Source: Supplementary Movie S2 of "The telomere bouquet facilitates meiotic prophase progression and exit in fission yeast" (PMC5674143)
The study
The authors film single fission yeast (S. pombe) zygotes going through meiosis and test what the telomere bouquet, the clustering of telomeres near the spindle pole body (SPB), does during meiotic prophase.

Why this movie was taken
It is the auxin-treated case of a conditional system. The bouquet protein Bqt1 carries an auxin-inducible degron (AID) and the cells express SCF-TIR1, so auxin is meant to target Bqt1 for destruction. Auxin (with thiamine, to lower new Bqt1 expression) was added about 30 min before filming. Markers: Bqt1-AID-mCherry (Bqt1), Rap1-YFP (telomeres) and Sid4-Cerulean (SPB). The single merged panel appears to show these as red, green and blue respectively; the colours are inferred, not stated. Overlap of all three looks white. Each image is a continuous sweep through 3.6 µm of depth, deconvolved, taken every 5 min at 28 °C. The printed clock runs from about 0 to 4 h 25 min. Scale bar 5 µm.

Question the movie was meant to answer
With auxin present, how do the Bqt1, telomere and SPB signals behave over time, in number, position and relation to each other?

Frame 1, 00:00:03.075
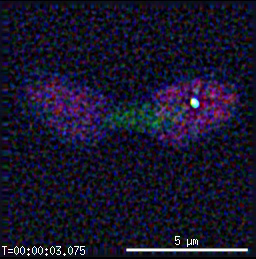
This is a single zygote, formed by two fused fission yeast cells whose nuclei have joined. In meiotic prophase, Bqt1 and Bqt2 connect Rap1 on the telomeres to the SUN protein Sad1 in the nuclear envelope, gathering chromosome ends beside the SPB as the bouquet (PMC4660835). Known from other work, dynein pulls the SPB along cytoplasmic microtubules, so the nucleus sweeps back and forth as a "horsetail", helping homologues align; the bouquet normally dissolves before meiosis I. Here auxin should let SCF-TIR1 ubiquitinate Bqt1-AID for proteasomal destruction, testing whether the bouquet needs Bqt1 continuously once formed.

About 30 minutes into auxin, the bouquet still appears intact: Rap1, Sid4 and Bqt1 coincide in one compact focus, with no separate telomere foci. Bqt1 makes a distinct focus there, well above the diffuse signal around it, so it is not yet depleted, although one near-saturated frame cannot say how much has already gone. Faint Rap1 haze, probably the nucleoplasmic pool, stretches from mid-zygote toward the focus in one half, consistent with a horsetail nucleus trailing its SPB, although one frame cannot show movement. The slight offset of signals within the focus may be motion or channel misalignment. The diffuse signal filling both halves is probably cytoplasmic background or autofluorescence, not bouquet-bound Bqt1.

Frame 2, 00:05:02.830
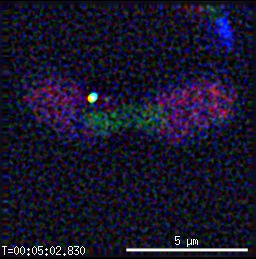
The SPB has crossed from one half of the zygote to the other with the telomeres still attached, which now supports horsetail movement directly. The single focus of Rap1, Sid4 and Bqt1 has shifted about 4 µm in 5 minutes. The faint Rap1 haze, probably nucleoplasm, now extends from near the focus back toward mid-zygote, so the nucleus has reversed its polarity behind the SPB. Dynein pulling on SPB microtubules is the likely motor; five-minute sampling hides the route and any reversals, so this is only net displacement.

No Rap1 focus has been left behind, so the telomere–SPB linkage appears to be holding under load, and Bqt1 signal persists in the focus despite auxin. The Bqt1–Rap1 edge stays on the same side of Sid4 although the nucleus has reversed, which favours channel misalignment over telomeres trailing the SPB. The Sid4-channel patch outside the zygote is probably unrelated material, not a detached SPB.

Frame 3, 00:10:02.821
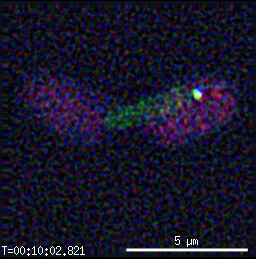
The zygote is still in horsetail prophase. Its SPB has returned to the half where filming began, a net shift of about 4.3 µm in five minutes, with the telomeres still attached. The faint Rap1 haze, probably nucleoplasm, now stretches from mid-zygote toward the SPB from the opposite side, so the nucleus has swung round again to trail its leading point. A second crossing suggests that the cytoplasmic microtubules and dynein still work with auxin present.

Rap1 remains in one focus with Sid4, so no telomere cluster has visibly detached. Bqt1 still appears to contribute to it. The telomere-rich part looks slightly less Bqt1-weighted than before, perhaps the start of depletion, but one merged, near-saturated spot cannot establish that. If Bqt1 is falling, what remains may suffice, or other contacts may hold the formed bouquet.

The offset within the focus has partly rotated, so motion between channel exposures may contribute, weakening my earlier preference for misalignment alone. The Sid4-channel patch outside the zygote has gone while the SPB persists, supporting its being unrelated.

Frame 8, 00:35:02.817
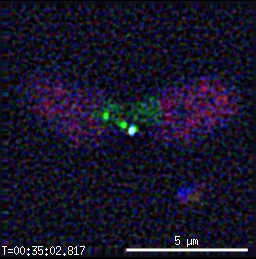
The bouquet has begun to come apart. Through 30 minutes Rap1 stayed in essentially one cluster on the SPB while the horsetail nucleus made two more crossings, one of about 5.4 µm by 20 minutes and one of about 3.6 µm back between 25 and 30. By 35 minutes, about 65 minutes into auxin, two Rap1 foci lie roughly 0.4 and 1.2 µm from the single Sid4 focus, while some Rap1 remains beside it. So telomeres are detaching in groups, not all at once.

The detached foci show no evident Bqt1, whereas the focus at the SPB still carries it clearly. Its Bqt1 signal dipped at 20–25 minutes and was strong again at 30, so it has fluctuated more than steadily fallen. Detachment therefore starts before Bqt1 is gone, perhaps once too little remains to hold every telomere against dynein's pull.

Normal bouquet dissolution before meiosis I is the main alternative. The SPB is now mid-zygote and the Rap1 haze spans a shorter nucleus, which could mean horsetail movement is ending, or just a snapshot mid-sweep. No SPB separation is visible, so meiosis I has not evidently begun; how soon it follows will help distinguish the two.

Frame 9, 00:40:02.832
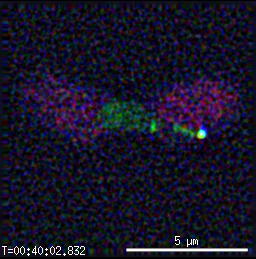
The SPB has swung about 2.9 µm deeper into one half of the zygote, so horsetail movement continues and the mid-zygote position at 35 minutes was probably a mid-sweep snapshot. This weakens normal late-prophase dissolution as the cause of the detachment, without excluding it.

The bouquet is now partial. Some Rap1 still travels with Sid4, while a discrete Rap1 focus lags about 2 µm behind, beside the nucleoplasmic haze. The haze remains mid-zygote, so the SPB probably leads on a narrow extension of the nuclear envelope. With fewer telomeres attached, dynein's pull should reach fewer chromosomes directly.

Bqt1 has not clearly disappeared: it appears to overlap Rap1 at the SPB, but not in the lagging focus, which fits residual Bqt1 holding the remaining telomeres. The faint Rap1 trail just behind the SPB, perhaps with some Bqt1, could be telomeres strung along the envelope or motion during the sweep. The second detached focus may lie within it, or have rejoined the SPB.

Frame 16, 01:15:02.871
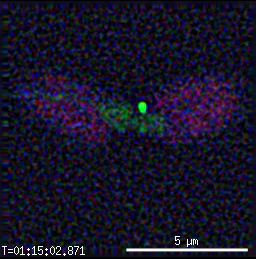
The bouquet has gone from partly attached to dismantled in stages, while the SPB has kept sweeping. At 45–50 minutes Rap1 foci stretched in a string behind the leading SPB, as if telomeres were strung along an envelope extension. When the SPB came back to mid-zygote at 55–60 minutes, the string drew in and most bright Rap1 again lay with it. On the next outward sweep, at 65 minutes, the Rap1 split: the largest cluster stayed about 3.6 µm behind, while a substantial part still rode with the SPB and a small focus trailed it by 0.8 µm. The SPB returned beside the cluster at 70 minutes, and now one cluster stands alone mid-zygote. The last SPB-bound telomeres may have joined it during that meeting.

The cluster shows no evident Bqt1. Bqt1 at the SPB was weaker from 45 minutes and only intermittently above background by 60–70, supporting depletion. Continued SPB sweeps of nearly 4 µm per 5 minutes further disfavour normal late-prophase dissolution. The cluster's compactness suggests telomeres can stay together without the SPB, probably through telomere–telomere or heterochromatin contacts.

No distinct Sid4 focus is visible now. Weak patches in the opposite half may be a blurred or out-of-depth SPB, but neither is secure, so SPB loss cannot be inferred.

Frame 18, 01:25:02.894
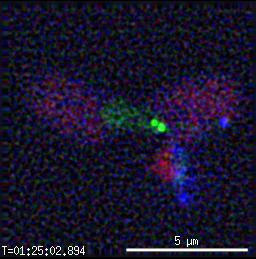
The SPB and telomeres are now visibly uncoupled. A single Sid4 focus reappears beside the nucleoplasmic Rap1 haze at 80 minutes, then travels about 4.8 µm into the opposite half by 85 minutes, ending roughly 2.6 µm from the nearest Rap1 focus. So the SPB was not lost at 75 minutes, and the machinery that moves it, probably dynein on microtubules, still works without visible Rap1 attachment.

No clear Rap1 or Bqt1 accompanies Sid4, as expected if auxin has removed the link, although weak remnants could be hidden. The telomere cluster shifts less than 1 µm in the SPB's direction and the haze stays mid-zygote, so bulk chromatin is not following the full sweep. The modest shift may reflect pull through the nuclear envelope or residual attachments.

The cluster now resolves into two Rap1 foci about 0.35 µm apart, either because telomere contacts are loosening or because neighbouring foci have turned into view. The split Bqt1- and Sid4-channel patch apparently outside the zygote is probably drifting material, not Bqt1 recovery.

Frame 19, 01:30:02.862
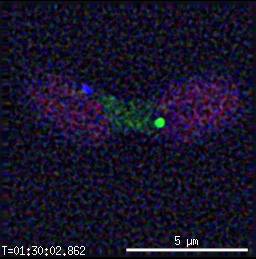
The SPB has made another long crossing, about 5.8 µm in five minutes, while the telomeres stayed almost still. Sid4 now lies in the opposite half of the zygote, about 3.3 µm from the Rap1 focus, which moved only about 0.2 µm. This weakens residual telomere attachment as the explanation for the small shift at 85 minutes. Dynein-driven movement probably continues, about two hours into auxin, so the zygote still looks to be in horsetail prophase.

The nucleoplasmic Rap1 haze remains mid-zygote but reaches toward the SPB, ending about 0.6 µm short of it. The SPB is probably drawing out the nuclear envelope without carrying the telomeres, which now sit at the far end of the nucleus, the reverse of a bouquet.

The two Rap1 foci appear as one, so they have either rejoined or overlap in projection; their separation at 85 minutes was not lasting dispersal. Neither this focus nor Sid4 carries evident Bqt1. The Bqt1- and Sid4-channel patch outside the zygote has gone, consistent with drifting material.

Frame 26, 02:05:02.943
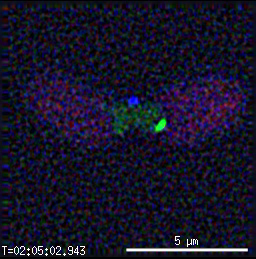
The zygote seems to be leaving horsetail prophase, with its telomeres still grouped away from the SPB. The SPB was still moving strongly early on: it came back over the nucleus at 95 minutes, then moved about 3.2 µm out by 100, ending nearly 5 µm from the Rap1 cluster. Its return was halting: about 1.8 µm back by 105, 0.5 µm outward again by 110, then 1.2, 0.8 and finally only 0.1 µm back per five minutes, to rest beside the mid-zygote nucleus. The Rap1 haze is now more compact, so dynein-driven pulling is probably winding down, although a pause is possible. Large sweeps more than an hour after telomeres began detaching argue strongly that auxin, not normal dissolution, broke the bouquet.

The telomere cluster barely moved and remains about 1.5 µm from Sid4, across the nucleus, so proximity has not rebuilt the bouquet and no Bqt1 reappears. Its elongation probably reflects closely apposed telomere groups. At 100 minutes the haze stopped about 2 µm short of Sid4, suggesting that the SPB drew out mostly envelope, not bulk chromatin. Sid4 remains single, with no visible spindle-pole separation.

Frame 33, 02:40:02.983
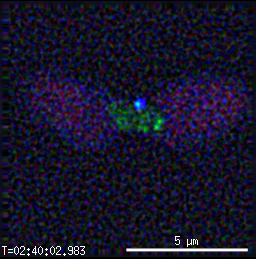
The zygote has left horsetail movement: Sid4 stays beside the mid-zygote nucleus, shifting about 0.7 µm per five minutes at first and then 0.5 µm or less, so the earlier slowdown was not just a pause. Dynein pulling has probably ceased as cells approach meiosis I.

The telomere cluster first held together as two bright Rap1 foci about 0.4 µm apart. From about 2 h 30 it broke into dimmer, more scattered foci. The nucleoplasmic Rap1 haze persists, so bleaching alone is unlikely. Telomere–telomere contacts are probably loosening; in mitotic fission yeast, CDK phosphorylation of Rap1 also releases telomeres from the envelope, and something similar may operate here.

One small Rap1 focus lies about 0.5 µm from the SPB at 2 h 30–2 h 35 and overlaps it now. With no evident Bqt1 and other foci about 1 µm away, this is more likely chance proximity or projection than bouquet recovery. The broader Sid4 signal might precede SPB separation, but two poles are not resolved.

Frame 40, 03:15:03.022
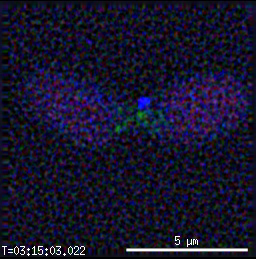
The zygote is holding in a quiet stage between horsetail movement and chromosome segregation. Sid4 stays a single focus at the edge of one mid-zygote nucleus, ending only about 0.2 µm from where it was, so no pulling has resumed. The broader Sid4 signal at 2 h 40 has not led to resolved poles, about 70 minutes after the large sweeps ended. Meiosis I may be slow, or SPB separation may be failing. In other work, loss of bqt1 leaves the SPB uninserted in the envelope and blocks spindle formation unless centromeres substitute for telomeres (PMC8435293), but this movie shows no spindle, and two poles could still be too close to resolve.

The telomeres remain dispersed as dim, changing Rap1 foci across the nucleus, one brightening briefly at 3 h 10. The Rap1 overlapping the SPB shrank to a trace at its nuclear side that lasted until about 2 h 55 and was gone by about 3 h; one focus now lies about 0.5 µm away, another about 1.5 µm. Rap1 had therefore stayed within about 0.5 µm of the SPB for some 25 minutes, so a weak, temporary contact is possible as well as chance. With no evident Bqt1, it is not bouquet recovery. The Rap1 haze has also dimmed, so bleaching may now contribute to the fading foci, alongside telomere dispersal.

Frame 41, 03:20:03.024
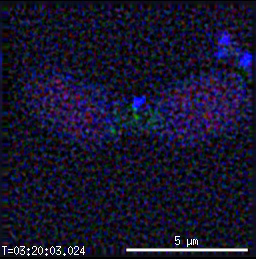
The zygote is still in the quiet stage before chromosome segregation, with the SPB and telomeres uncoupled and no visible spindle-pole separation. Sid4 remains one focus at the nuclear edge and shifts only about 0.2 µm. The two discernible Rap1 foci shift by a similar amount in the same direction, keeping their distances of roughly 0.5 and 1.5 µm from the SPB. Such a shared shift fits the nucleus or whole zygote drifting, rather than renewed dynein pulling on the SPB.

The nearer Rap1 focus seems to extend faintly toward Sid4, but this is close to noise and carries no evident Bqt1, so it is not evidence of bouquet recovery.

The Sid4-channel patches that have appeared beyond one half of the zygote are probably drifting material like that seen earlier. They lie outside the cytoplasmic signal, over 4 µm from an apparently unchanged SPB, so they are unlikely to be separated poles or SPB fragments.

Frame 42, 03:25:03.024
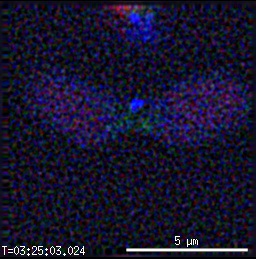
The zygote remains paused before chromosome segregation, with one SPB beside one mid-zygote nucleus. Sid4 shifts only about 0.1 µm, so dynein pulling has not resumed, and no second pole is resolved. The faint nucleoplasmic Rap1 haze has not divided into two masses, so nothing suggests that anaphase I has begun.

The telomeres are now barely detectable. The two Rap1 foci seen five minutes ago are no longer distinct, leaving a weak patch about 0.9 µm from Sid4. The faint extension toward the SPB is gone too, supporting noise or chance proximity over reattachment. Telomere dispersal, movement out of focus and bleaching could all contribute. Rap1 release from telomeres is also possible, but so weak a signal cannot show it.

The Sid4-channel material outside the zygote has relocated by several micrometres while the SPB stayed put, strengthening the view that it is drifting material. Bqt1-channel signal beside it lies well outside the nucleus and is not evidence of Bqt1 recovery.

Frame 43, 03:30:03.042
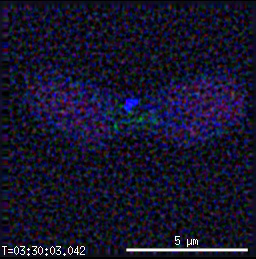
The zygote is still paused before chromosome segregation, and its telomeres still carry Rap1. Two dim Rap1 foci are discernible again in the mid-zygote nucleus, about 0.7 and 1.1 µm from Sid4 and roughly 1 µm from each other. Their near-disappearance five minutes ago was therefore probably due to focus, telomere movement or noise. This weakens my suggestion that Rap1 had been released from the telomeres. The foci cannot be matched individually to the earlier pair, but telomeres remain dispersed, with neither a rebuilt cluster nor evident Bqt1.

Sid4 shifts only about 0.2 µm, so dynein pulling has not resumed. Its focus looks slightly more elongated, with perhaps two lobes about 0.35 µm apart. That could be duplicated SPBs starting to separate, but a similar broadening at 2 h 40 led to no resolved poles, and the present shape differs little from the last. The Rap1 haze has not divided, so there is no sign of anaphase I. The material outside the zygote has gone, again consistent with drift.

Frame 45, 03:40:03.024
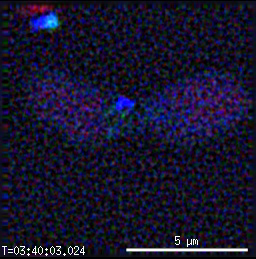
The zygote is still paused before chromosome segregation, about four hours into auxin, with its telomeres dispersed and no second spindle pole resolved. Sid4 creeps only about 0.2 and then 0.1 µm per five minutes beside the mid-zygote nucleus, so dynein pulling has not resumed. Its focus now looks broader, about 0.75 µm across, perhaps with two lobes. SPB duplication and early separation could produce this, but the lobes remain joined and their shape changes from frame to frame, so it is a hint only.

Rap1 remains in dim foci that change position: two lay about 0.8 and 1.1 µm from Sid4 at 3 h 35, and now one lies about 0.5 µm away, with a weaker patch about 1.3 µm away. Without evident Bqt1, the nearer one is probably a chance neighbour. The Rap1 haze is too weak to outline the nucleus reliably, but shows no separation into two masses.

The bright material outside the zygote, with signal in all three channels, appeared abruptly nearly 5 µm from the SPB, so it is probably more drifting debris.

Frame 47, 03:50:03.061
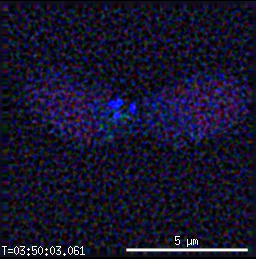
The zygote's SPB material has come apart, so the long pause is ending, apparently abnormally. By 3 h 45 Sid4 resolves into a larger focus and a smaller one about 0.6 µm apart, which supports reading the two-lobed shape at 3 h 40 as the start of separation. Now three Sid4 foci are visible beside the mid-zygote nucleus, the third about 0.5 µm from the larger focus and the others about 0.7 µm apart.

Two foci alone would fit duplicated SPBs separating for meiosis I, but a third suggests fragmentation or a displaced piece of SPB. In other work, bouquet loss causes SPB and spindle defects at meiosis I, so earlier Bqt1 loss may have left this SPB vulnerable; this movie alone cannot show that link. Three foci in one frame could also reflect an uneven or moving pair of SPBs captured during the depth sweep.

Weak Rap1 patches remain dispersed, one about 0.3 µm from the newest Sid4 focus without evident Bqt1, so probably by chance. The faint haze shows no nuclear division.

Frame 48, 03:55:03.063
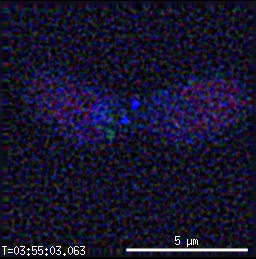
The zygote's Sid4 now divides into two kinds: a pair of compact foci of similar size, about 0.75 µm apart, and a new diffuse cloud spreading into one half. The pair could be the two smaller foci of five minutes ago after shifts of roughly 0.2 and 0.4 µm, and the simplest reading is two separated SPBs at the start of meiosis I.

The large focus has gone, and the cloud appears in the same interval, centred about 0.75 µm from where that focus lay. Most of the Sid4 body may therefore have been displaced from the nuclear edge, either dispersing or lying partly out of focus, which would support fragmentation. In other work, SPBs in bqt1 mutants fail to insert into the envelope and are displaced into the cytoplasm (PMC8435293), but an unrelated body in that half cannot be excluded.

The poles are hardly farther apart than the widest gap before, so if a spindle links them it is short and not elongating quickly. Microtubules are unlabelled, so a functional spindle cannot be confirmed. The one discernible Rap1 patch lies about 0.85 µm from the nearer Sid4 focus, without evident Bqt1, so the telomeres remain uncoupled. No divided nuclear haze indicates anaphase I.

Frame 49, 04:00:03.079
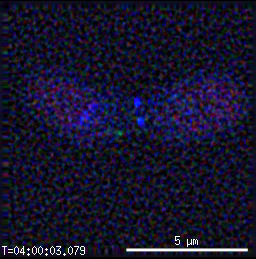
The zygote keeps two compact Sid4 foci for a second frame, which favours a pair of separated SPBs, while the Sid4 cloud persists in one half. Their spacing barely changes, from about 0.75 to 0.8 µm, while the axis between them turns by roughly 45°: one pole moves only about 0.1 µm and the other about 0.7 µm. A pair that pivots without parting is probably held together by a short spindle or shared nuclear envelope, although this is only two frames.

In the study's auxin-free zygotes, separating SPBs reached nearly 3 to 4 µm within about 15 minutes, so so little separation about 15 minutes after the poles first resolved hints at poor spindle assembly. Tilt in depth could hide some length.

One small Rap1 focus remains about 1 µm from the nearer pole, without evident Bqt1, so the telomeres are still uncoupled. The Sid4 cloud has moved about 0.5 µm farther into that half and now lies about 2 µm from the pair. It raises the signal above that of the other half, so it is not plain cytoplasmic background; displaced SPB material or another body coming into the imaged depth would fit. Nothing indicates anaphase I.

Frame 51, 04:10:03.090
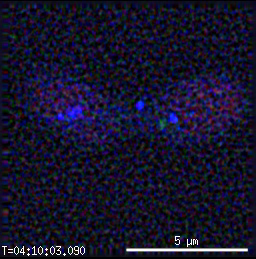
The two Sid4 poles have started to move apart, after staying close together for about 20 minutes. Their spacing holds at 0.8 µm until 4 h 05, then nearly doubles to about 1.5 µm by 4 h 10, as one pole moves about 1.2 µm and the other barely shifts. A meiosis I spindle may finally be elongating, which weakens my hint of failed assembly, though it still appears late and short. The one-sided movement and the axis turning by more than 50° would also fit a poorly anchored pole wandering. Without labelled microtubules, this movie cannot separate these.

A diffuse Rap1 patch lies about 0.5 µm from the moving pole without evident Bqt1, so it is probably a chance neighbour. No divided nuclear haze indicates anaphase I.

The Sid4 cloud in the other half has persisted, brightened and moved farther out, now about 2.8 µm from the nearer pole. Its Bqt1-channel signal hardly exceeds the surrounding cytoplasm and it carries no evident Rap1, so there is no clear sign of broad autofluorescence. Displaced SPB material is plausible, but an unrelated body is not excluded.

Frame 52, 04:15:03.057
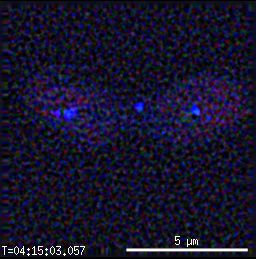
The two SPBs keep separating for a second interval, which favours a slowly elongating meiosis I spindle over a pole wandering at random. Their spacing grows from about 1.5 to 2.3 µm, and their axis turns by nearly 20° to lie almost along the zygote. Movement is still one-sided: one pole travels about 1 µm while the other stays essentially in place mid-zygote. A spindle anchored at one end could do this, but cytoplasmic pulling on a detached pole is not excluded.

A very weak Rap1 patch again lies about 0.5 µm behind the moving pole, on the side facing its partner. If real, it may mark chromatin moving with that pole, which weakens my chance-neighbour reading. Without evident Bqt1 it does not suggest bouquet recovery, and no divided nuclear haze establishes anaphase I.

The Sid4-channel patches in the other half persist, shifting only about 0.2 µm. They remain possible displaced SPB material or autofluorescence. The tiny spot about 0.6 µm beyond the moving pole is too faint to call a fragment.

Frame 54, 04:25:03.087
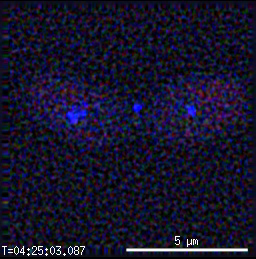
The spindle poles have stopped separating: the two Sid4 foci hold about 2.2–2.3 µm apart for ten minutes and shift together by only about 0.1–0.2 µm. Such coordinated drift at near-constant spacing favours poles held by a common structure over a detached pole being pulled away, weakening that alternative. A metaphase I spindle would fit, as would stalled elongation, but microtubules are unlabelled.

The Rap1 patch behind the moving pole is no longer discernible, so it cannot be taken as chromatin travelling with that pole, and anaphase I remains unshown. The tiny Sid4 spot beyond that pole has gone, so it was not a lasting fragment. The larger Sid4-channel patch persists as a compact, irregular body whose signal is stronger than either pole's. It shows no Bqt1-channel signal above the cytoplasm, so broad autofluorescence is less likely. Displaced SPB material remains plausible, but without a second SPB marker it is unproven.

Overall, Bqt1 faded with auxin, telomeres left a still-sweeping SPB and later dispersed, and no bouquet visibly re-formed. Meiosis I appears late, but one zygote cannot show that bouquet loss caused this.

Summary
In fission yeast meiotic prophase, Bqt1 helps link Rap1-bound telomeres to the envelope beneath the SPB, while dynein, known from other work, drives horsetail sweeps. About 30 min into auxin (clock 0), this zygote still had a compact bouquet: Rap1, Sid4 and Bqt1 crossed the cell together. Rap1 foci began detaching between 30 and 35 min, while Bqt1 was still clear at the SPB, and partly drew back to it at 55–60 min. At 65 min Rap1 was split between a detached cluster and the SPB; from 75–80 min only the cluster was seen, and Bqt1 was lost. The SPB swept on without visible telomeres, 5.8 µm between 85 and 90 min, before slowing to rest by about 2 h 05. The cluster held together until about 2 h 30, then dispersed into dim foci. Sid4 stayed essentially single until it resolved into separate foci at 3 h 45, three by 3 h 50. At 3 h 55 the largest was gone and a diffuse Sid4 cloud appeared nearby, moving into one half and becoming compact. The other two, putative poles, stayed 0.8 µm apart until 4 h 05, then separated to about 2.2 µm by 4 h 15–4 h 25.

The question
Largely answered for this zygote. Telomeres and SPB share one focus at 0–30 min, separate in stages from 35 min, and lie more than 3 µm apart at 90 min, with no lasting re-formation. Rap1 goes from one focus to several, regroups into one or two, then disperses after 2 h 30. Sid4 goes from one focus to two or three from 3 h 45. Bqt1 at the SPB fluctuates, weakens from 45 min and is not distinguishable from background from about 80 min. Bleaching alone is unlikely, since the diffuse Bqt1-channel signal fell only by about a third by then; near-saturated signals still prevent exact levels. In the study's auxin-free zygote, Bqt1 and telomeres stayed on the SPB until 45–50 min and were lost as the SPBs separated, by 55 min. Here Bqt1 loss preceded SPB separation by about two and a half hours. That contrast supports auxin as the cause of early loss, but one zygote per condition cannot prove it, nor that bouquet loss delayed meiosis I.

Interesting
1. Telomeres stayed clustered for over an hour away from the SPB, without evident Bqt1, dispersing only after sweeping stopped. Telomere–telomere or Bqt4–envelope contacts might hold them, and CDK might release them, as it does in mitosis (PMC4660835). Clustering is fairly sure; the mechanism is a guess. Test: count foci after Bqt4 loss, or with CDK inhibited or Rap1 phosphosites mutated.

2. The SPB swept far while telomeres and the Rap1 haze stayed mid-zygote, perhaps drawing out mainly envelope. In the study's other auxin-treated zygotes, the SPB also travels along microtubules well away from what appears to be bulk chromatin. The uncoupling is confident; the envelope extension is inferred. Test: image envelope, histone and SPB markers every few seconds.

3. Sid4 waited about 100 min between the end of sweeping and resolved separation, then left a bright, irregular body about 2.7 µm from the nearer pole. It appeared as the large Sid4 focus vanished, so displaced SPB material is plausible: bqt1 mutants leave SPBs uninserted and displaced into the cytoplasm (PMC8435293), and the study's other auxin-treated zygotes show Sid4 foci away from chromatin. The wait is clear; the body's identity is not. Test: compare many zygotes with and without auxin using tubulin and a second SPB marker, plus a Sid4-untagged control for autofluorescence.

